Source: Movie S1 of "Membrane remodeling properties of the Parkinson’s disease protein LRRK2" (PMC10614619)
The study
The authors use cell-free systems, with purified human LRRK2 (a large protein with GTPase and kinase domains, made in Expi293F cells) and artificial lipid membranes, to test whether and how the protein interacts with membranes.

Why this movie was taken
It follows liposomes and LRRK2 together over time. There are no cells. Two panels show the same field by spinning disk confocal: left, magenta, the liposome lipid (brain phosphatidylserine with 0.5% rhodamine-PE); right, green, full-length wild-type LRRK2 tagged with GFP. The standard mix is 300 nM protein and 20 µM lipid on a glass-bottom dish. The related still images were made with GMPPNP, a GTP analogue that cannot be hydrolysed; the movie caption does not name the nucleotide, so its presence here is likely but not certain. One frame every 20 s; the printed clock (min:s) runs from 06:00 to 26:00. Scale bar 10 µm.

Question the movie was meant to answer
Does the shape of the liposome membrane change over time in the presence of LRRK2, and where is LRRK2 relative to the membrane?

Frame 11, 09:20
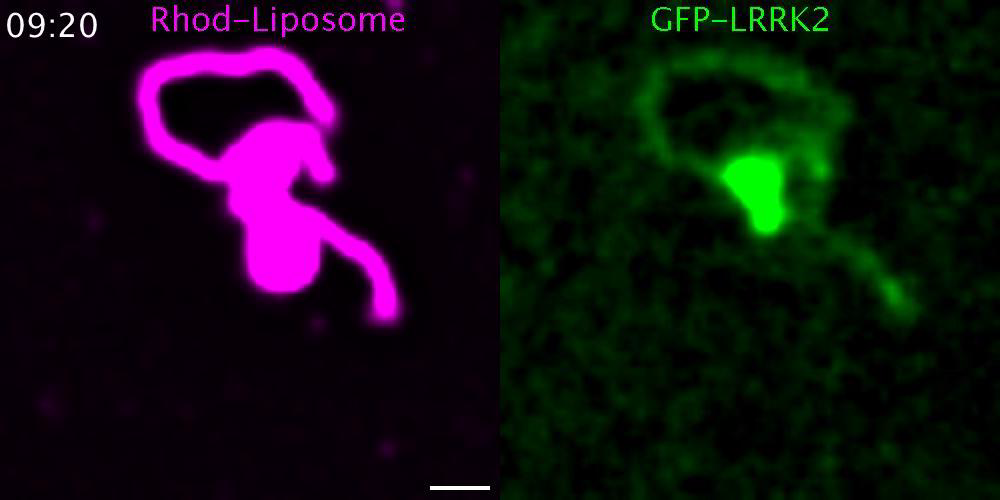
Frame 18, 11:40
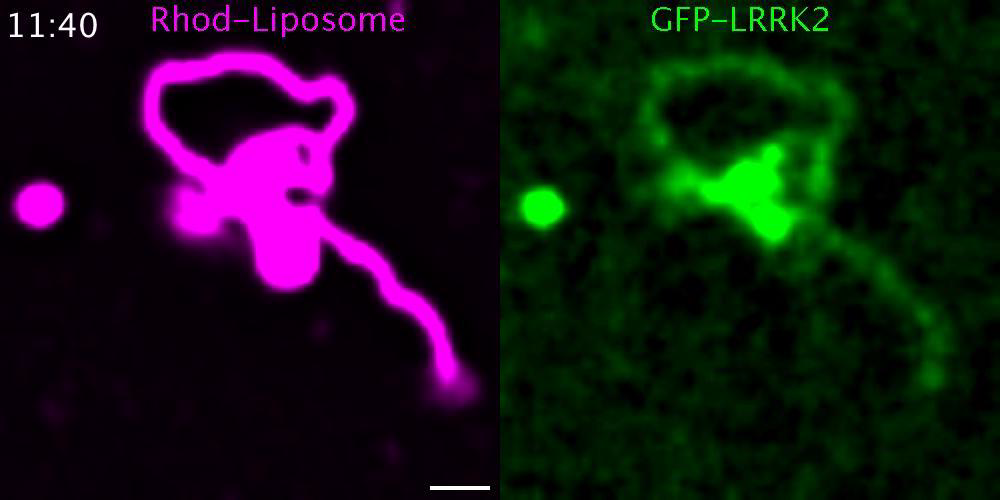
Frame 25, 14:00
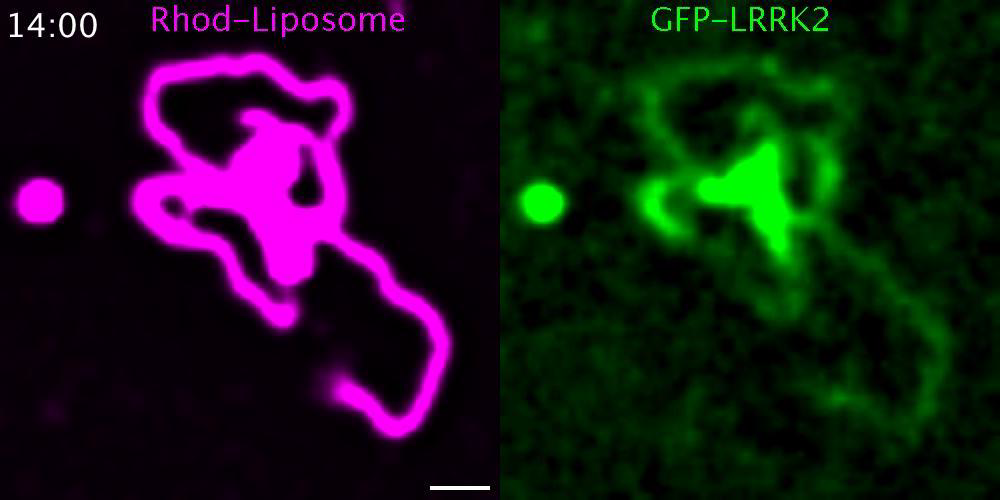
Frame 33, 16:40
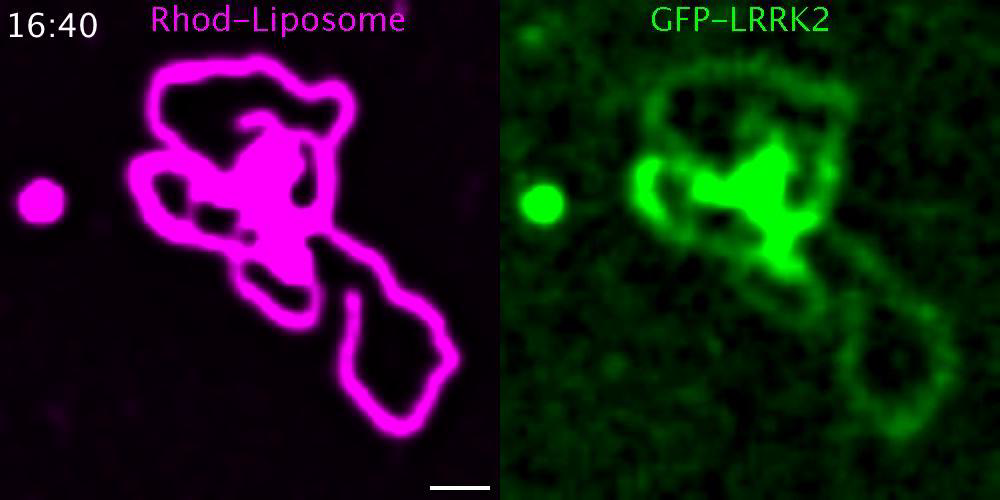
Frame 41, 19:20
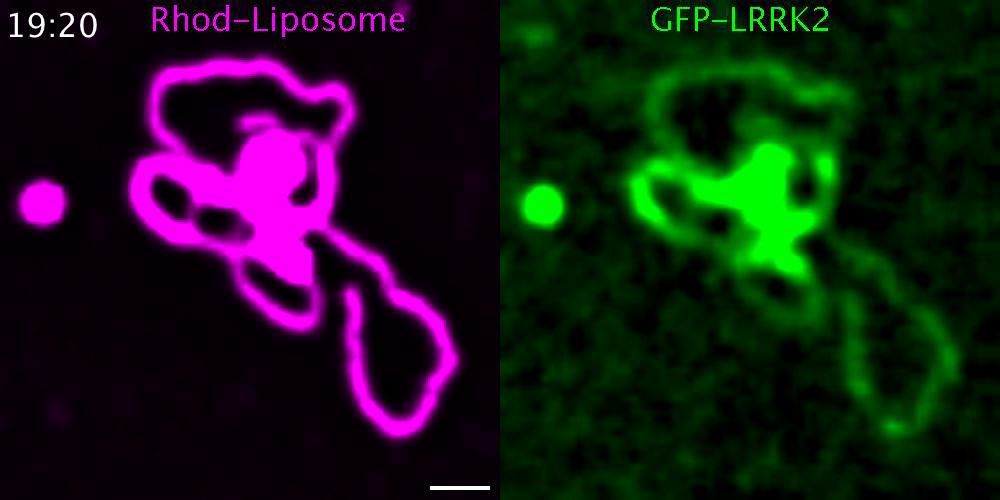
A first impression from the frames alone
The tubule roughly doubles in length while its older bends stay in place, as if growing along its own track or at its tip. Seen: from 11:00 the outer bend and proximal kinks of the right-hand tubule keep nearly the same position, while the visible length goes from about 36 to 75 µm (earlier measurements). A second bend forms near 14:00 and then also stays put, and new length appears beyond it. Established: a freely moving tube fed from its base should carry its bends outward. Inference: either the tube slides lengthwise through a fixed curved path, or the shaft is anchored to glass or stiff and membrane reaches the tip through inner layers, as in a multilamellar tube. The earlier notes treat the body as source but do not ask where new length is inserted. Part of the late gain may be out-of-focus tube entering the plane.

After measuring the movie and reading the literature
LRRK2 tubule lengthens while its shaft stays still
In the one LRRK2-coated membrane tube that could be traced throughout, the tube more than doubled in length while mainly its last few micrometres moved sideways and the bends further back stayed in place; what holds the shaft still and where new material enters were not tested.

What is untested comes first: no growing tube was bleached, no z-stack was taken, and bare and passivated glass were not compared. The outline's behaviour is seen; the mechanism is inferred. The count is one traced tube in one movie.

A liposome body sends out a tube that grows at 6-7 µm/min and then stops. From frame 16 to 33 it goes from 27.7 to 65.8 µm beyond a fixed point near its base. All three bends stay, shifting 0.02, 0.07 and 0.01 µm per µm of growth; a rod pushed out from its base would give 1. Two of these small shifts differ from zero, and one bend buckles slightly, so a little length may enter the shaft. The bend seen at 11:00 was not yet fixed and settles from about frame 19.

The movement lies at the end. In 20 of 20 growth steps the shaft moved sideways by a median under 0.4 µm, and in 18 of 20 the last 4 µm moved more than twice as much. When growth ends, the tip is also nearly still. A debris spot shows no comparable drift over frames 1-19. The traced part of the upper loop settles base first over about two intervals.

The first reader held that feeding from the base must carry bends outward. A fluid membrane need not do so. On formed tubules the paper finds lipid recovering in seconds and LRRK2 not recovering in 600 s (Fig. S2C). I therefore favour, at about 50%, lipid running through a stationary coat with new coat added near the tip. Width texture prefers zero shift in 12 of 13, 12 of 15 and 15 of 16 frame pairs, though its best lag is near zero in fewer, and it could be tied to the glass. End GFP matches the shaft in 15 of 19 frames; four are dim, not fully explained by blur.

Sliding through a track on the glass (25%) and inner layers or bundles extending (15%) remain open. The glass is a likely anchor, since no passivation is described.

Absolute lengths are provisional: the tube looks 2.4 µm wide against 107 nm by EM.

The paper shows stills and reports coat and lipid mobility, but no figure viewed says where length is added. Flow beneath a scaffold is known for endophilin tubes (PMC5576516). What is left as new is the measured still shaft during growth.

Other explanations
1. The whole coated tube slides along a track held by the glass (about 25%). For: bends and sideways stillness look identical; A and B shift slightly and B buckles. Against: width texture prefers zero shift in most pairs, with the confound above. Not excluded.
2. Inner layers, or a tube within a bundle, extend past a fixed outer one (about 15%). For: freeze-thaw liposomes may be multilamellar; LRRK2 bundles nanotubes (Fig. 4A); the tube looks thick and thins (4.67 to 3.00 µm at 10-20 µm, frames 9-33). Against: width falls along the whole tube together with no step between old and new; bleaching and saturation confound it.
3. The coat hardens with age, without glass contact (about 7%). For: the distal part is flexible and the same tube is later still. Not separable here.
4. Preformed tube coming into focus (about 3%). Against: steady rate over 24 frames with a continuous tip. May affect single steps.
5. Drift or repeated frames: excluded by a still debris spot and tip motion beside a still shaft.

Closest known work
Nearest opened: PMC10614619 (source): same tube, stable coat and fluid lipid. Left as new: the measured stillness of bends and shaft during growth, and the restriction of motion to the end.
PMC5576516 (opened, passages): lipid flows beneath an endophilin scaffold when a tube is extended. Differs: external pulling, resistance and scission.
PMC4956757 (opened, passages): I-BAR tubes in vesicles are immobile at high density with no stiffening. Differs: inward tubes; no still shaft behind a growing tip in the passages read.
PMC2862293 (abstract only): bacterial dynamin-like coat structure.
Nine searches found no report of this pattern, in titles and abstracts of open papers only. Dynamin coat growth at ends and myelin figures are recalled, not checked.

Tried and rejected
First automatic tracing discarded; the anchored trace replaced it. First drift check returned zeros and was redone with one usable spot. GFP-texture lags: growth peaks r 0.10-0.16 at inconsistent lags. Thinning as proof of inner-layer feeding: confounded. Plateau tip steps (0.2-2.1 µm): endpoint jitter, not used. My first version said seven searches; it was eight, now nine. It also said the upper loop settles in order from the arc test, which a check did not clearly show; the trace in a check supports it for two intervals.

